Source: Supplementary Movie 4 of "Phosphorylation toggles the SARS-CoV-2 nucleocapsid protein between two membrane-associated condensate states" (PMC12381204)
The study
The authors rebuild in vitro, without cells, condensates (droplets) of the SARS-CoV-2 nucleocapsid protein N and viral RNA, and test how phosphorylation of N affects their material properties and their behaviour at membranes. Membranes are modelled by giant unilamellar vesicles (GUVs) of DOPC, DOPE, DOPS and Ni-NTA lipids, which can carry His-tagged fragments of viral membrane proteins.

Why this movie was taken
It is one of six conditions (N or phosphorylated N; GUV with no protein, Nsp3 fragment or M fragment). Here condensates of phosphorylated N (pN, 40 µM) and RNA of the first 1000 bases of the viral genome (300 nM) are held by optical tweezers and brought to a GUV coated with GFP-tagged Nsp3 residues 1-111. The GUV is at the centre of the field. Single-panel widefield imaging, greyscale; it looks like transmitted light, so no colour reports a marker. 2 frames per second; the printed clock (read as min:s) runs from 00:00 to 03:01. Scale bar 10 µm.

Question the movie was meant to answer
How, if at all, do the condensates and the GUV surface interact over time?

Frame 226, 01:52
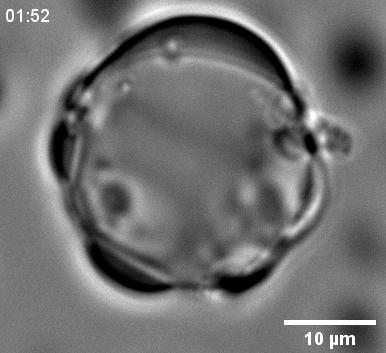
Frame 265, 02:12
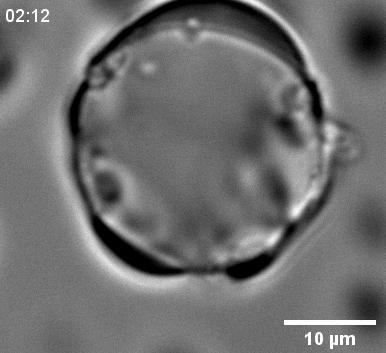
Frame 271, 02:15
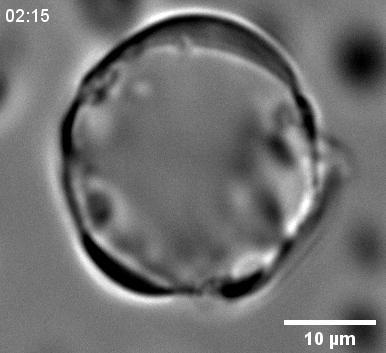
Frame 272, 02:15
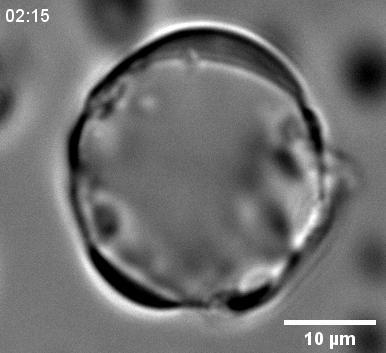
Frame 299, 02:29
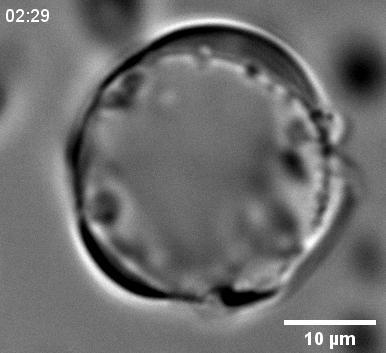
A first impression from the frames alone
Possible inward budding: a pale body under the pinch elongates into the lumen and leaves a small separate body inside. Seen: by 01:38 a pale oval body lies inside the rim at this pinch. At 01:43 it is larger, and by 01:48 it is stretched inward with a small dot at its inner end. At 01:52 the dot, roughly 1 µm, stands apart from the rim, and it remains visible, at varying focus, to 03:01. Late in the movie it shifts with the granule trapped under the large lens, so it may still be tethered. Established: condensate adhesion and line tension can drive membrane invagination in other condensate-GUV systems. Inference: wetting plus local liquid delivery may push slack bilayer inward into a bud or tube that pinches off or hangs on a thin neck. The notes called these pale bodies folds or buds and did not follow this sequence. A lipid vesicle already present, or a patch on the vesicle surface above or below focus, could look the same.

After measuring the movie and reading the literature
Apparent inward bud is a newly landed droplet
In one vesicle, what looked like membrane pinching off a small bud is better explained by droplets landing and spreading on its outside, next to a small grain that was probably already there.

What this movie cannot settle comes first: there is no membrane dye and no z-stack, and the small dot could not be tracked without gaps. Everything below concerns one site on one vesicle.

The proposal was that wetting by phosphorylated N/RNA droplets pushes membrane inward into a bud whose tip separates in the lumen. The shapes are real, but the full-rate frames point to a simpler origin.

The pale body begins as a delivered droplet. At frame 188 a bright droplet is at the pinch; at 189 it is a pale oval inside the outline. The body changes at 4 of 4 landings, frames 188, 197, 201 and 214. It also lengthens gradually at frames 204-213 without a landing, as a spreading lens may and as a bud might. After frame 214 it fades while the outer contour becomes continuous. That it sits off the outline's plane is inferred.

The dot probably does not come from the body. A dark/bright doublet is clear on the lumen side at frames 150-166, 11-19 s before the first landing, and again at 184-187. A dark spot stays near the pinch through the landings, and a doublet is seen again at frame 215. Against this, the track has gaps at 170-182, 188-189 and 214, the dark pole jumps 0.84 µm over frames 213-215, and the pole axis turns from near horizontal to diagonal. The last droplet looks lumpy. A different dot brought by that droplet stays possible, at about 0.17; the older granule is 0.75.

The dot lay 2.7-3.2 µm from the dark contour at frames 156-176, before any body existed, and 2.8 µm at 215-218. It was within about 1.1 µm at 190-213, and the distance grew to 4.35 µm by 262. Its median step relative to a lens granule is 0.108 µm per 0.5 s, below my estimate of about 0.7 µm for a free 1 µm particle. Yet its mean squared displacement rises to 0.42 µm2 at 10 s, and no free-particle control was run, so attachment is only likely. No neck is visible, but a thin one would not be resolved.

None of 5 other movies shows the sequence at sampled frames, but none repeats this condition. The paper shows this case as complete wetting in Fig. 2d and the cholesterol version in Supplementary Fig. 4. The nearest known result is condensate endocytosis in giant vesicles, PMC11187966; nothing new is left that I can support. I score the finding low.

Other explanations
1) Inward bud or tube driven by wetting, pinched off or on a thin neck. For: dot at the inner end at f215-218, rising distance from the rim afterwards, gradual lengthening at f204-213, slack vesicles (324 vs 301 mOsm). Against: body starts as an outside droplet, a similar dot precedes it, no neck seen. About 0.06. 
2) The f215 dot is a different object, carried in by the lumpy f214 droplet, the older granule being lost or hidden. For: 0.84 µm jump, cover at f214, changed axis and spacing. Against: similar doublet, dark pole still to the left, nearly the same place as at f187. About 0.17. 
3) The dark spot at f190-213 is only a contact-line or diffraction feature. For: nearer the contour. It would lengthen the gap in the dot's track but would not remove the doublet at f150-187; not exclusive of the main reading or rival 2. 
4) Pre-existing vesicle rather than protein granule: a variant of the main reading, not separable here. 
5) Splice or repeated frames: only f258-259 repeat, outside the key frames; rejected.

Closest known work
Nearest, opened: PMC11187966, glycinin condensates endocytosed by giant vesicles, with confocal proof of enclosure and an inferred nanometric closed neck. Same inward direction; here there is no proof of enclosure and no whole droplet is engulfed. 
PMC10203268, opened: wetting, budding, engulfment and ruffling when excess membrane is available. Same physics class, different protein. 
PMC12381204, source, opened: same movie, wetting reported. 
Abstracts only, not opened: PMC12376574, PMC11926106, PMC11214096. 
Left as new: nothing that I can support; a real bud would be a new case of a known kind.

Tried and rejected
Pale-body area by threshold: merged with neighbours and missed the body at several frames; not used. Automatic trackers: crashed, lost the dark spot or jumped; replaced by per-frame lists of extrema. Late track f274-364: wandered onto other features; not used, late persistence rests on views. Step correlation of dot and granule in a check contained mismatches; not used. Withdrawn from the first version: 'steps only at landings' (the body also changes gradually at f204-213) and 'same polarity' without the changed axis; dating the doublet to 26 s before the first landing is narrowed to 11-19 s.

